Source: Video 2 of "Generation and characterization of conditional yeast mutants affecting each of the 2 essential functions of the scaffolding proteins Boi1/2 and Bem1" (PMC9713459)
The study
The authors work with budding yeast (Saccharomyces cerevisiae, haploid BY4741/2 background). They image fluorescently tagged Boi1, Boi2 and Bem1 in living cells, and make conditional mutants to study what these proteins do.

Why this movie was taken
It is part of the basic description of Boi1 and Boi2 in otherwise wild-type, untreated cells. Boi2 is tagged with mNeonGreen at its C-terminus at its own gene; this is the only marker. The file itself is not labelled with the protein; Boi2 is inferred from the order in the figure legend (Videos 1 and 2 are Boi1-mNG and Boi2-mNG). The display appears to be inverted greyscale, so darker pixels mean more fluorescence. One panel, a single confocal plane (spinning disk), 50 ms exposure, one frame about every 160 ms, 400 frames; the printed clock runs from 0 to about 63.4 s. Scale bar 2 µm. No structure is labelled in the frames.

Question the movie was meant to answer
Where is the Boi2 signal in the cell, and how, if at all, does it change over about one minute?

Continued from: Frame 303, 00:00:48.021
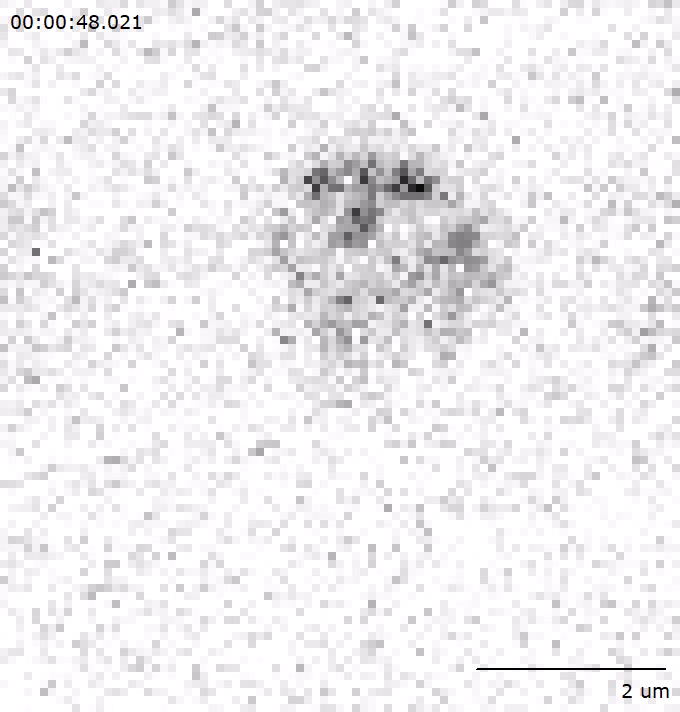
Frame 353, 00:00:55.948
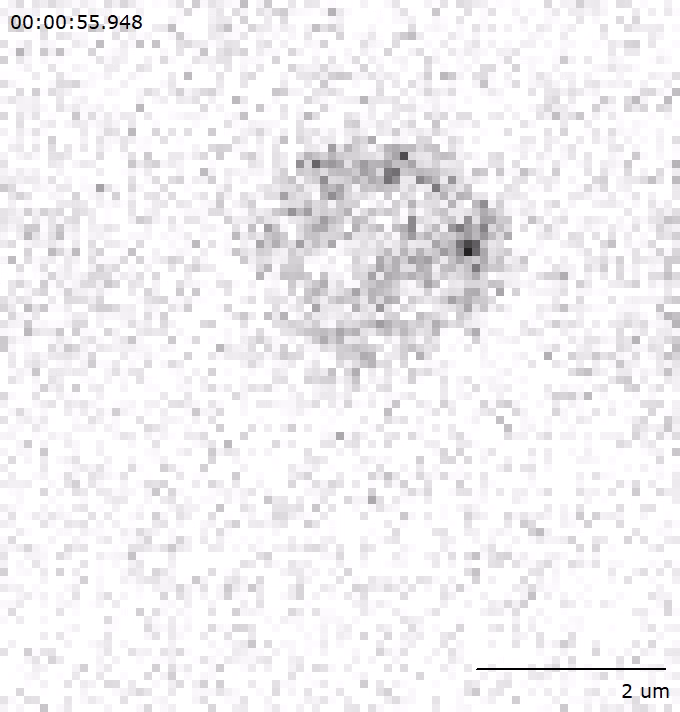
Boi2 becomes less concentrated at its polar sites, and by 55.9 s it forms a weak, nearly complete cortical ring with one compact cluster, at the far-end site, still dominant. The inner cluster is dense at 49.3 s, so the weakening in my last note was at least partly transient there, but it is gone by 50.7 s. The separated patch then disperses by 52.0 s, while the near-end clump peaks briefly at that time and fragments by 54.7 s. The far-end patch, faint at 49.3 s, is compact by 50.7 s and stays within about 0.1 µm of its old site. A weak patch on the cortex opposite the separated patch also appears and is fading by 52 s.

Gain at the far-end site means that bleaching is not the whole explanation, although it clearly lowers the total: the profile's signal falls to about a third of its starting level by 53 s, and weak signal from cells at the field edge falls in step. Staggered changes suggest local binding and release. However, loss of the inner cluster as the outline widens slightly, from about 2.4 to 2.55 µm, also fits focus moving from grazing cortex toward the equator. True redistribution around the cortex is possible, but a single plane cannot separate the two.

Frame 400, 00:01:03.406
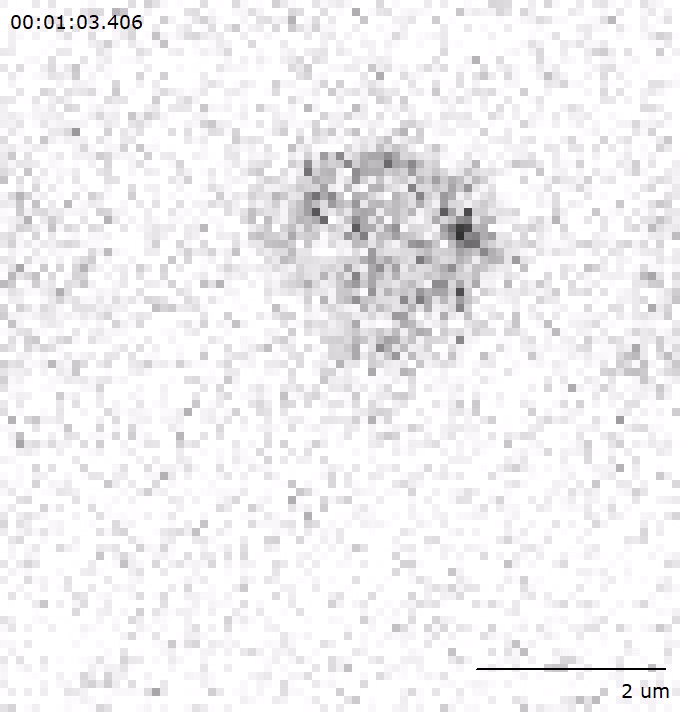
Boi2 rebuilds one dominant cluster while the rest of its former polar domain stays weak, so polarity now rests largely on a single site. The far-end patch grows from a small spot at 55.9 s to a dense body about 0.4 µm across by 59.8-60.9 s, shifting by less than about 0.2 µm. Bleaching cannot produce this gain. Signal across the whole profile, including its diffuse interior, also rises by about a fifth between 55.8 and 57.7 s, so a focus change probably contributes. The cluster strengthens proportionally more than the whole, so local recruitment is still likely, perhaps sustained by Cdc42-GTP. By 62.1 s the cluster lengthens along the cortex, then looks looser and weaker at 63.4 s, consistent with lateral spread or partial release.

Elsewhere, Boi2 flickers in faint patches, and diffuse signal fills the interior. The near-complete ring I described does not sharpen, so lasting redistribution around the cortex is not supported.

Over the minute, Boi2 shows a persistent cortical bias with clusters that strengthen, fade and return within seconds. Binding and exchange at recurring sites probably explain this, with focus changes a rival explanation. The profile ends with about 40% of its starting signal, while other cells at the field edge keep about a third, so bleaching can account for the overall decline but not for the shifts between sites.

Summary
Boi2 is a cortical scaffold. From other work, it binds acidic lipids and Cdc42-GTP and helps link polarity signalling to exocytosis. Here Boi2-mNeonGreen starts as a patchy crescent on one side of a profile about 2.5 µm across, probably a bud (0 s). The bias persists, but its internal pattern changes within seconds. The crescent's near stretch empties between about 2 and 6 s. The far part of the flank fades by 10.8 s, refills from 13.3 s, and is weak again by 17.7-18.4 s. An inner cluster creeps about 0.3 µm between 17.6 and 22.4 s, then fades in place. A clump at one end of the former crescent dominates until about 47 s, while a second inner cluster and the far-end patch fade and return near their old sites. The clump and inner cluster weaken together at about 48 s. The far-end patch then becomes dominant by 59.8-60.9 s and loosens by 63.4 s. The profile's total signal falls to about 40% of its start, much as in other cells at the field edge, so bleaching can explain the overall decline. Binding and release at recurring sites probably explain the shifts between sites; focus drift may contribute.

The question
The movie answers partly. Boi2 is concentrated at the cortex on one side of the cell profile, with weaker diffuse and clustered signal inside (0 and 7.9 s). Over a minute this pool does not stay fixed: it goes from crescent (0 s) to separate clusters (19.8-28 s), to one dominant clump with smaller spots (35.3 s), to one weaker cluster at the far-end site (63.4 s). Most clusters change strength in place; only one inner spot visibly creeps, and none is seen to carry Boi2 from one site to another. Location is fairly clear, although bud identity is a guess because mother and neck are not visible. In the companion movie, which the legend order assigns to Boi1, a similarly patchy, small profile lies beside a larger, evenly labelled cell, which supports that guess. The cause of change is unclear, since one plane cannot separate Boi2 exchange from focus change, and one cell cannot show generality.

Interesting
First, Boi2 clusters fade and return near the same places (the far-end patch at 41-45 s and again from 50 s, the inner cluster at 35-42 s). Local anchors could recruit it repeatedly. Confidence is moderate; test with FRAP and simultaneous imaging of a Cdc42-GTP sensor and exocyst.

Second, dominance passes from the clump to the old far-end site after the clump weakens at 48 s. Boi2 sites may compete for a limited pool through Cdc42 feedback. Confidence is low, because the signal of the whole profile also falls and then partly recovers at 56-58 s, as defocus would produce. Fast volumetric imaging with a reference membrane marker would test for real redistribution; rapid Bem1 depletion would test the feedback.

Third, Boi2 clusters sit well inside the outline for seconds (one spot roughly 0.7 µm inside, from about 13 s to 27 s, moving only about 0.3 µm). They may be slowly diffusing clusters on grazing cortex or, less likely, tethered internal membrane. Confidence that they persist is good; their location is uncertain. Z-stacks with plasma-membrane and Sec4 vesicle markers would distinguish these.

